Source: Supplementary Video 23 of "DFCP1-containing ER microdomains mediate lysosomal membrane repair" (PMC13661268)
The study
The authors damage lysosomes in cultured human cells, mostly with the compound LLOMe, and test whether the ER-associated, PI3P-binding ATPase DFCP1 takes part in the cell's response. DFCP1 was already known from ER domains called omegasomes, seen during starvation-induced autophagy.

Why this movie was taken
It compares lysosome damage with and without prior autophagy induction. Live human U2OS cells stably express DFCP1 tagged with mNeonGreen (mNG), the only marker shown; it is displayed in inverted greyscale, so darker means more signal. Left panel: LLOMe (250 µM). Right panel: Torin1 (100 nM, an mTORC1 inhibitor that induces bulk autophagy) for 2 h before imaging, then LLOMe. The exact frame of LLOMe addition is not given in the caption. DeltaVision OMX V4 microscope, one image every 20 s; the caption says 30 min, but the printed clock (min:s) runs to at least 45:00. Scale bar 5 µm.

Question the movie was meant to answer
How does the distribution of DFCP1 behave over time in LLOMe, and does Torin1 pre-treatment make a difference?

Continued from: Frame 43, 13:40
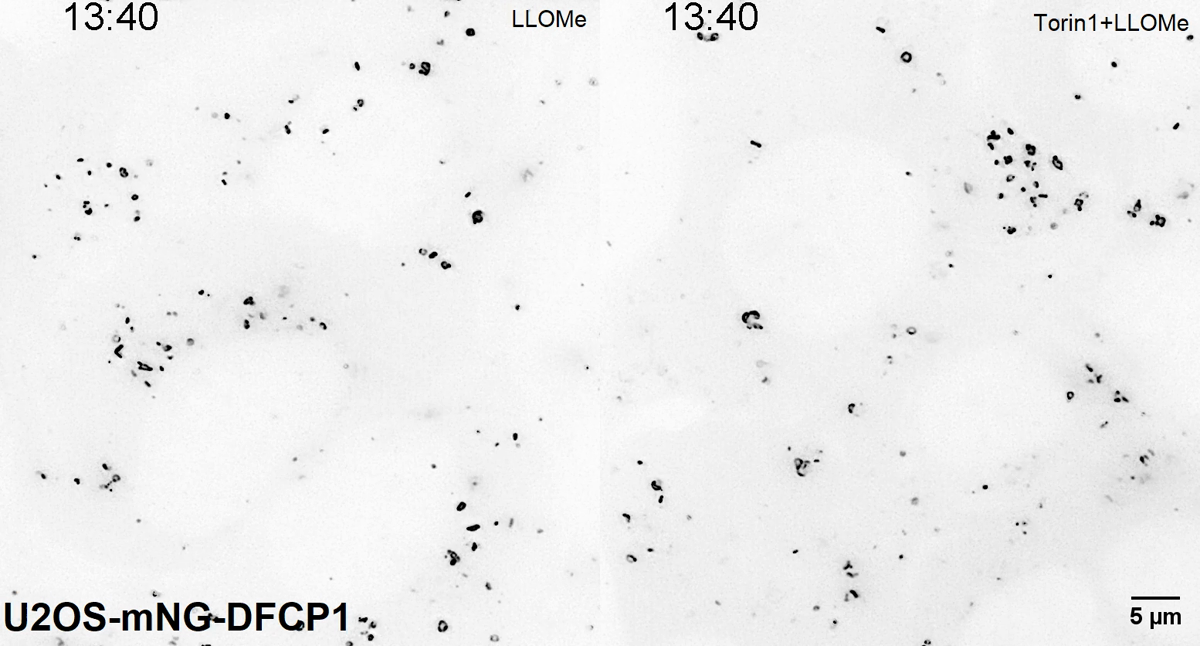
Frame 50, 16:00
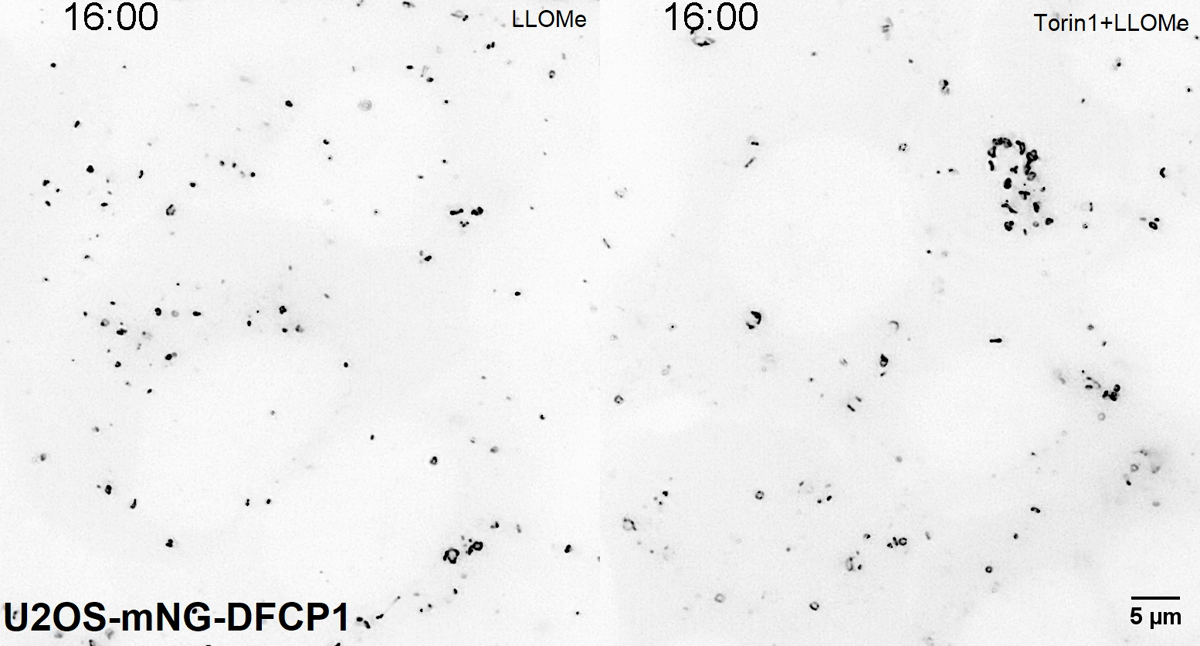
Both populations sustain their DFCP1 response by replacing sites, but its layout now differs. In the Torin1-treated cells, the main cluster beside the large nucleus packs tighter and its foci become thick rods and linked rings, while sites just outside it fade. DFCP1-bearing membrane may be concentrating around grouped lysosomes, though this is one region of one cell.

Above the smaller nucleus, one ring shrinks steadily from 14:00, becomes a dot by 15:00 and is gone by 16:00. This stepwise narrowing supports omegasome-like constriction more than tilt. Nearby, a speck grows into a rod about 1 µm long, probably a site assembling. Faint, wider arcs beside this nucleus last about a minute; they could be DFCP1 partly coating swollen lysosomes or large omegasomes.

In the LLOMe-only cells, the upper-left group and juxtanuclear arc loosen into smaller, scattered foci, while ring-shaped sites near the lower-right nucleus persist and draw together. The response is therefore redistributing rather than clearly ending.

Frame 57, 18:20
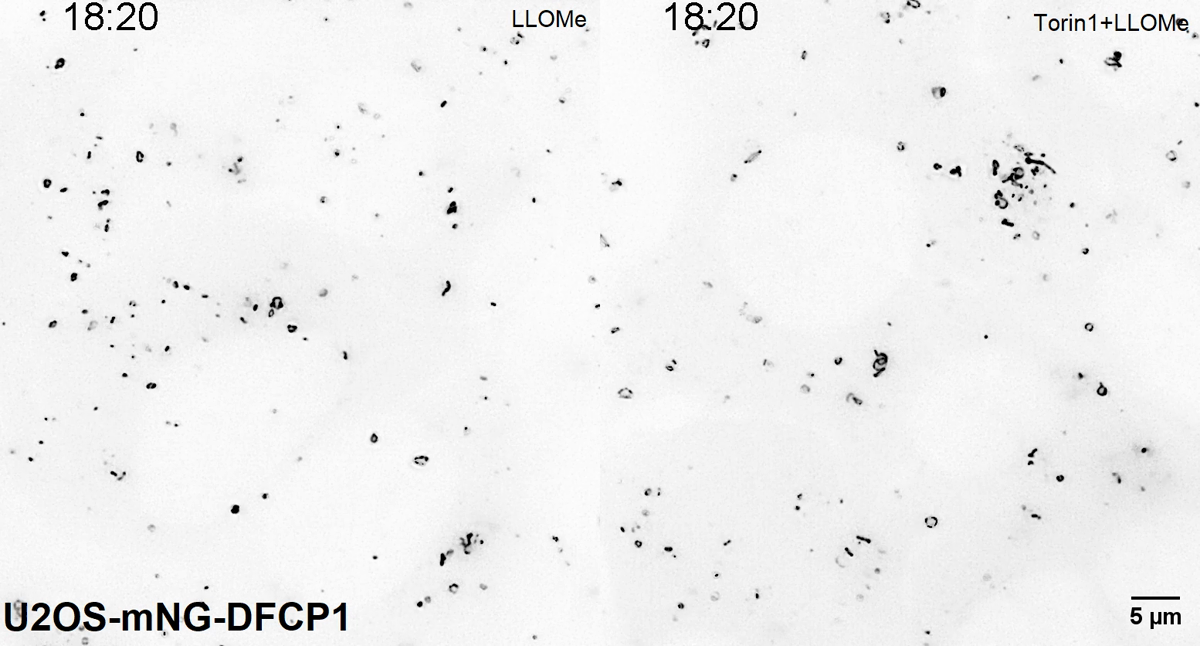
The Torin1-treated cells are now remodelling and partly dismantling their main DFCP1 cluster, just after the DFCP1 signal held in foci reaches its highest value so far in both populations, at about 17:20. From 16:20 the cluster's thick foci open into rings and thin rods. Its lower sites then shrink or vanish, and by 18:20 small specks and a strand nearly 3 µm long lie beside a tight core. DFCP1 may be leaving as PI3P falls, or spreading along ER tubules or the surfaces of damaged lysosomes; focus drift could contribute.

The loss is not general. Beside the smaller nucleus, a compact focus grows into a curled ring with a tail and a dot opens into a lasting ring, while a neighbouring group collapses to one ring. The rod above this nucleus shrinks steadily to a speck, completing a rise and fall of about four minutes.

The LLOMe-only cells now hold over 100 resolvable sites, against about 16 before their card, and keep exchanging them: the thick rings near the lower-right nucleus give way to a tangle of smaller foci, while a ring opens at one end of the juxtanuclear arc. Both populations therefore sustain the response through turnover, and the LLOMe-only cells still gain sites.

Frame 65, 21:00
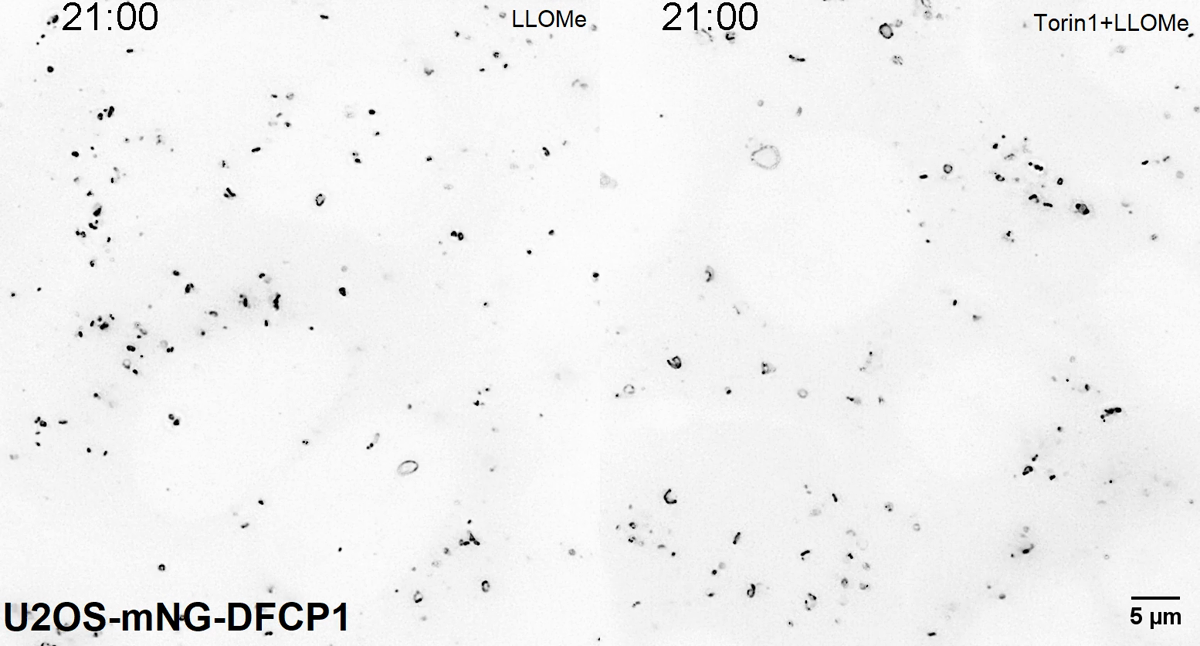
The Torin1-treated cells continue to dismantle their main DFCP1 cluster, while other sites form or enlarge. Its packed rings become short rods by 19:20, then separate and shrink into a loose scatter by 20:40. Breakup combined with shrinkage suggests local PI3P loss and omegasome constriction, with the remaining membranes moving apart. The curled ring between the two nuclei unfolds into a wide, thin outline by 20:00 and is nearly gone by 21:00. A teardrop-shaped ring further out lengthens and fades similarly, so opening and thinning can precede DFCP1 loss. Foci in the lower cytoplasm persist, arguing against general decline.

A faint elongated site beside the large nucleus opens into a thin ring about 3 µm wide. In the LLOMe-only cells, the ring near the lower-right nucleus widens and pales from about 19:20. Both could surround swollen lysosomes or lysophagy cargo, as omegasomes are usually nearer 1 µm. Elsewhere in these cells, the juxtanuclear arc and upper-left group gain compact dense foci, so recruitment continues and their earlier loosening was temporary.

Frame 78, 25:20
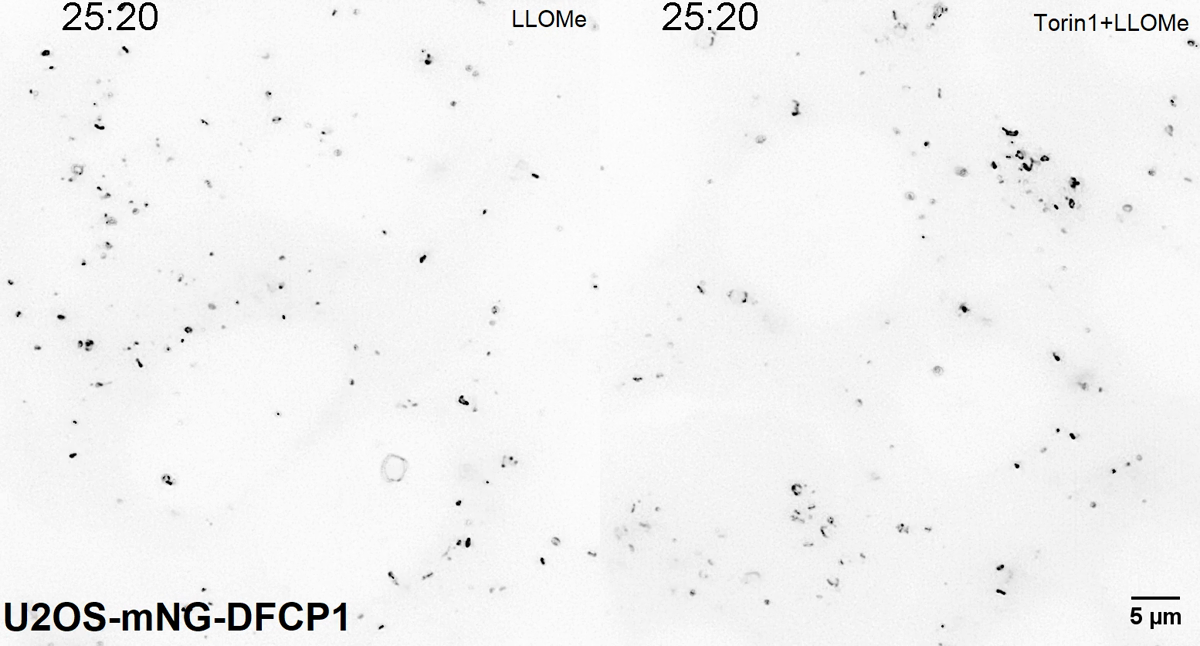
The LLOMe-only cells now carry less DFCP1 in their clusters, while the Torin1-treated cells rebuild theirs. Without Torin1, the juxtanuclear arc thins from about 22:20 and the upper-left group becomes smaller, paler foci by 24:40. These local losses are larger than the general fading, so DFCP1 is leaving there, possibly as PI3P falls, but dense new foci elsewhere keep the total number of sites above 100.

In the Torin1-treated cells, the loose scatter beside the large nucleus condenses into a tight, dense cluster by 25:20. Its earlier dismantling was therefore temporary, suggesting repeated local rounds of PI3P production. Many sites in the lower cytoplasm become paler.

One LLOMe-only site shows a full course: two dots over the lower-left nucleus merge, open into a ring that widens and pales by 24:00, then narrow back to a compact dot at 24:40 before vanishing. The wide Torin1 ring also contracts, breaking up and gathering into a small dense focus by 22:40 that then fades. DFCP1 therefore ends these sites by drawing together, as expected of constriction, and not only by thinning. The wide ring near the LLOMe-only lower-right nucleus persists while folding into two lobes and rounding again, which suggests a deformable membrane around cargo.

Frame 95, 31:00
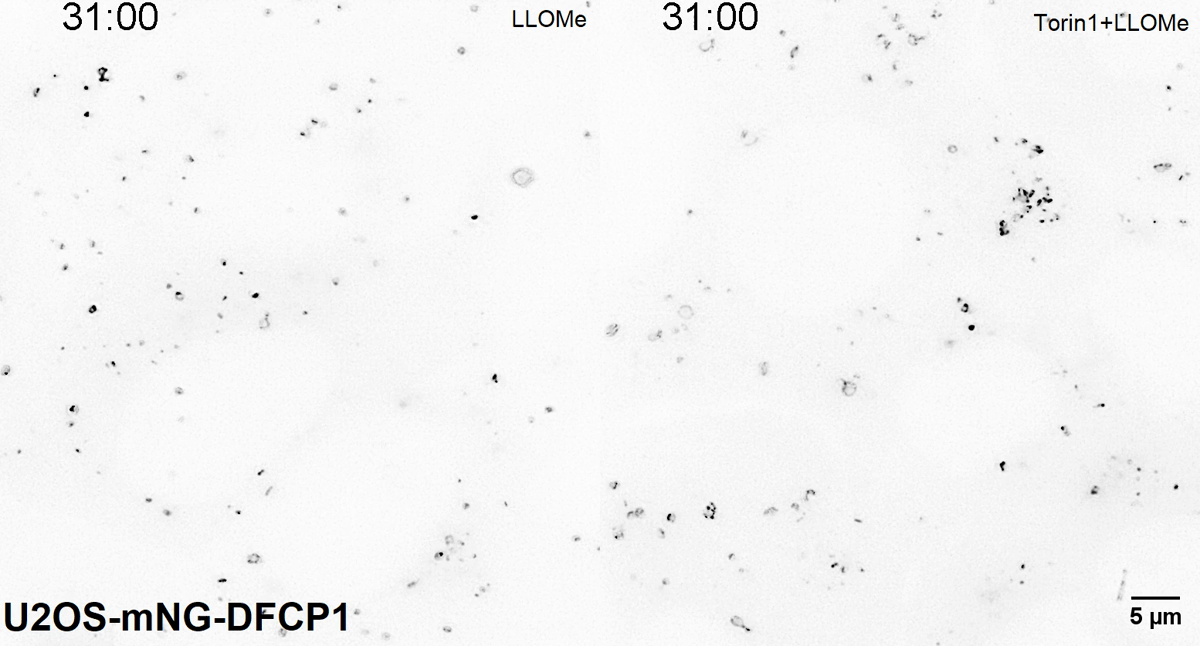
Both populations keep replacing DFCP1 sites. The LLOMe-only foci look much paler, but most of this is general fading: allowing for it, their number falls only slightly, from about 107 to 92. Without Torin1, the juxtanuclear arc is sparsest around 27:00–28:20 and partly recovers by 31:00, while the dense string near the lower-right nucleus at 27:20 becomes a small group of paler rings. A general end to PI3P production is therefore not shown.

The wide ring near that nucleus, about 2.3 µm across at 25:20, collapses within 20 s into a compact group of dense foci, then a dot, and is only a speck by 26:20. After more than six minutes as a ring, DFCP1 draws together before leaving, which fits ATPase-driven constriction of a large omegasome (PMC10329651) better than gradual thinning. Elsewhere, a ring and a rod merge by 27:40 into a compact focus that opens with one dense side by 28:40 and becomes a round, pale ring about 2 µm wide, probably around a vesicle or cargo.

In the Torin1-treated cells, the main cluster loosens, then regathers as finer foci by 31:00. Above the smaller nucleus, one focus gives way to several by 28:20, then only two remain, suggesting another local round. Rings still form in the lower cytoplasm.

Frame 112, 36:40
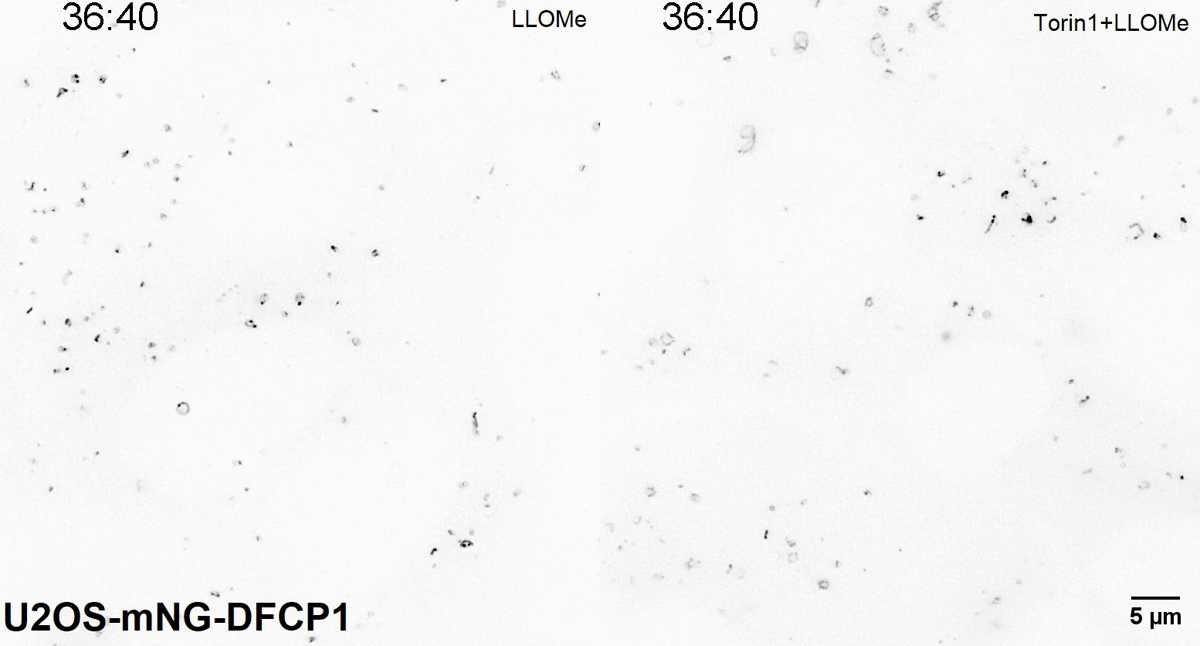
Both populations still answer with local rounds of DFCP1 assembly and loss, and the Torin1-treated cells disperse their main cluster again. It stays tight until 32:00, splits into thick rods and rings by 33:00, and by 36:40 is a loose scatter with only a few dense foci. In the lower cytoplasm, dense foci give way mostly to small, pale rings, with bleaching contributing to the paleness.

One full round plays out beside the smaller nucleus: specks become a broken outline about 3 µm long by 33:00, condense into dense curved rods, and are nearly gone by 36:40. DFCP1 probably gathered on ER membrane along one target, then left. Far above, a wide, pale, looped site is present throughout this interval, growing a curved tail by 34:40; DFCP1 has marked this spot since about 27:20, so its target, possibly a swollen lysosome, is unusually persistent.

The LLOMe-only cells regain many small foci left of and along the lower-left nucleus, and their total recovers from about 79 sites at 35:20 to over 100 by 36:40. Their wide, pale ring narrows back to a small dense focus at 32:00 and is gone by 33:00, another site ending by contraction. A dot over the lower-left nucleus opens into a clear ring by 36:40.

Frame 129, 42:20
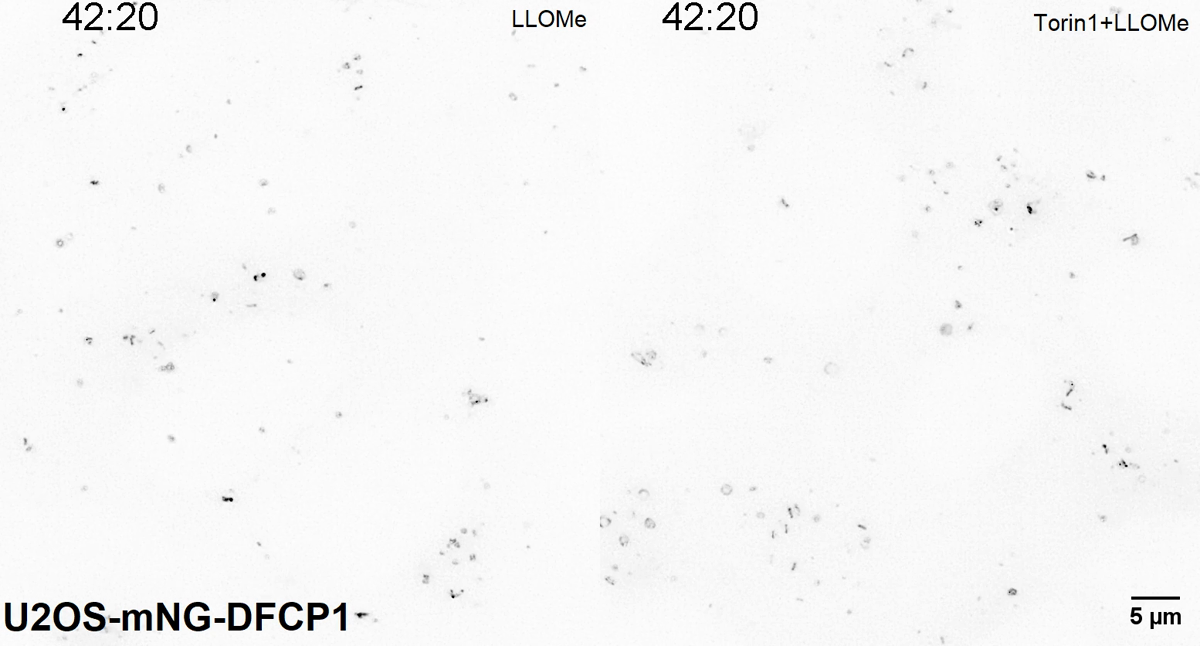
Both populations continue local assembly and loss of DFCP1, with no lasting change in the number of sites. The LLOMe-only cells show about 110 sites from 37:00 to 37:40, mainly along the juxtanuclear arc and to its left, then about 80 at 38:00. A fall this large within one 20 s step, across the field, may be a focus shift as much as DFCP1 release, so this should not be read as a clear burst. After it the number stays near 80–90 to 42:20, although the foci look paler as the general signal fades.

Near the lower-right nucleus, a group almost lost by 38:40 rebuilds to about ten foci by 42:20. A local rise against unchanged surroundings cannot come from bleaching, and fits PI3P being made locally.

In the Torin1-treated cells, the main cluster briefly tightens at 37:40, then breaks into pale rings and specks with a few dense foci. The looped site above loses its outline by about 39:00 and leaves only a faint patch, having marked the same spot for more than ten minutes: long-lived but transient. The lower cytoplasm still forms rings and short rods. Torin1 therefore does not prevent this late turnover, though continuing autophagy could supply some of these sites.

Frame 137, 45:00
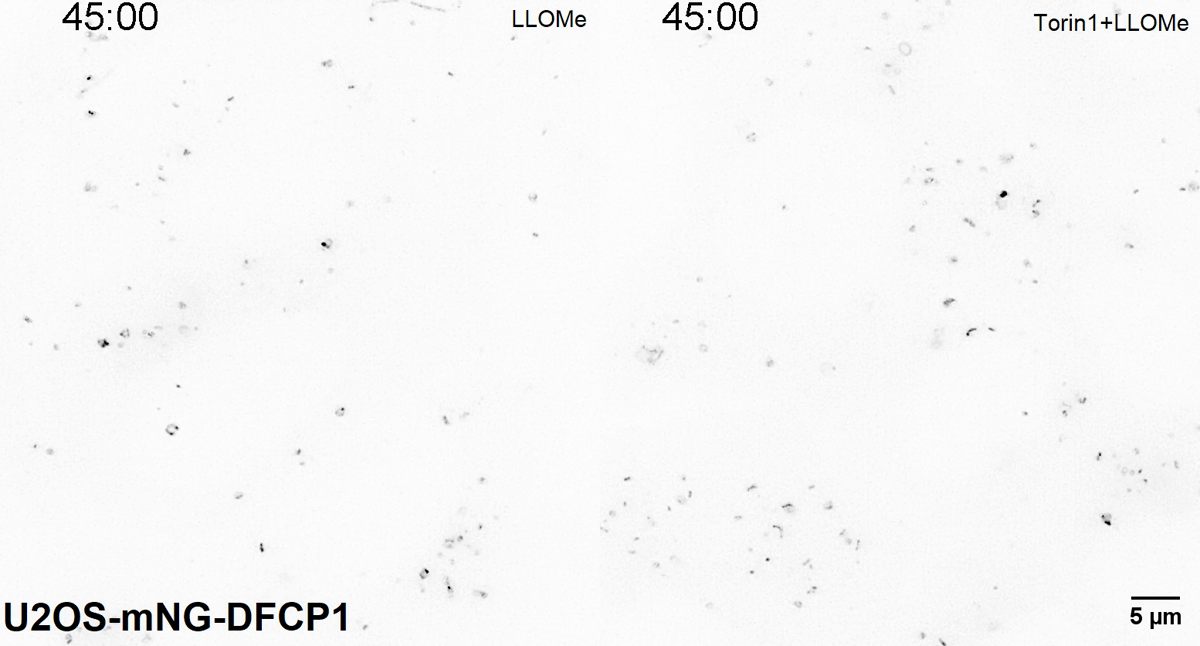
About 40 minutes after the title cards that probably mark LLOMe addition, both populations still assemble and lose DFCP1 sites locally. Without Torin1, a faint spot over the lower-left nucleus strengthens from 43:20 and becomes a roughly 1 µm ring with dense knots by 44:40, fitting an assembling omegasome. Below it, a dense pair shrinks to a weak speck. Farther out, an oval outline nearly 2 µm long opens by 44:00 and soon fades. The group near the lower-right nucleus strengthens until about 44:40 and begins to thin only at 45:00, again suggesting brief local PI3P production.

In the Torin1-treated cells, the main cluster strengthens until about 44:00, then disperses, leaving one dense focus. Curved rods form below it, while pale rings in the lower cytoplasm give way to specks and short rods.

Pale as they are, sites remain numerous. Allowing for steady fading, both populations still hold far more than before LLOMe: about 75 against 16 without Torin1, and about 90 against 43 with it. Prior autophagy induction therefore raised the baseline without preventing a later clustered response, and the response had not ended. Whether these sites repair lysosomes, support lysophagy or reflect continuing autophagy cannot be told from DFCP1 alone.

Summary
DFCP1 cycles between a cytosolic pool and ER-associated membrane, where PI3P probably recruits it. Before damage, the LLOMe-only cells hold mostly diffuse DFCP1 and about 16 resolvable foci, whereas the Torin1-treated cells carry about 43 scattered dots, rods and rings that form and vanish within minutes, as expected of omegasomes. Title cards at about 04:00 (LLOMe-only) and between 04:40 and 05:00 (Torin1) probably mark LLOMe addition. Sites accumulate from about 06:20–07:00 without Torin1 and, as faint patches, from about 06:00 with it. The DFCP1 held in foci is greatest at about 17:20 in both. The cytoplasm fades by about 1.5% per 20 s, already before LLOMe and with no change after it, so bleaching explains the lost contrast and depletion of the soluble pool is not shown.

Single sites dot, open, close and vanish over minutes, while groups thin and rebuild out of step. The LLOMe-only arc wanes around 25:20–28:20 and partly recovers; the main Torin1 cluster disperses by 20:40, re-forms by 25:20 and loosens again by 36:40. The late paleness is mostly bleaching: allowing for it, about 75 and 90 sites remain at 45:00.

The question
This movie largely answers the question. After probable LLOMe addition, DFCP1 changes from mostly diffuse (00:00, 04:00) to many clustered dots, arcs and rings (clear at 13:40) that keep turning over to the end. Allowing for bleaching, LLOMe-only cells rise about sevenfold, from 16 to about 110 sites (17:20–22:20), and Torin1-treated cells only about twofold, from 43 to 85–97, reaching a similar level. Torin1 thus raises the baseline (00:00) without preventing a clustered response of similar onset and peak time; the smaller relative rise is one field per condition, a few cells, and may reflect a ceiling or site overlap. Other movies of the study help: with the VPS34 inhibitor SAR405, LLOMe produces almost no DFCP1 sites, and DFCP1 arcs and rings lie against LAMP1-positive and galectin-3-marked vesicles. In this movie itself, lysosomes are unlabelled and neither a vehicle nor a Torin1-only control is shown.

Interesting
1. DFCP1 appears to build on a pre-existing target. In the Torin1-treated cells, a pale ring about 1.3 µm wide persists from 06:40; from 10:40 a dense dot grows on its rim, becomes a rod (13:00) and then a cap (13:40). The study's SEC61β movie shows a similar start on ER wrapping a vesicle. I am confident of the sequence, not of the target. Test: image DFCP1 with galectin-3, LAMP1 and SEC61β, comparing sites formed before and after LLOMe.

2. Wide, pale rings 2–3 µm across do not simply thin away: three collapse to a compact focus before vanishing (LLOMe-only at 25:20–25:40 and 31:00–32:00; Torin1-treated at 22:20–22:40). This resembles the ATPase-dependent constriction of large omegasomes (PMC10329651). Confidence is high for the collapse, moderate for constriction. Test: repeat with ATPase-dead DFCP1 and LC3; rings should stall instead of closing.

3. Torin1-induced sites are scattered, but after LLOMe DFCP1 concentrates beside the large nucleus while sites beneath the smaller nucleus dwindle (04:20 versus 13:40). Damage may compete with autophagy for DFCP1 or PI3P. Confidence is low to moderate, since focus shifted around 05:00. Test: count DFCP1 sites with galectin-3 and ATG13 in volumes, including a Torin1-only control.

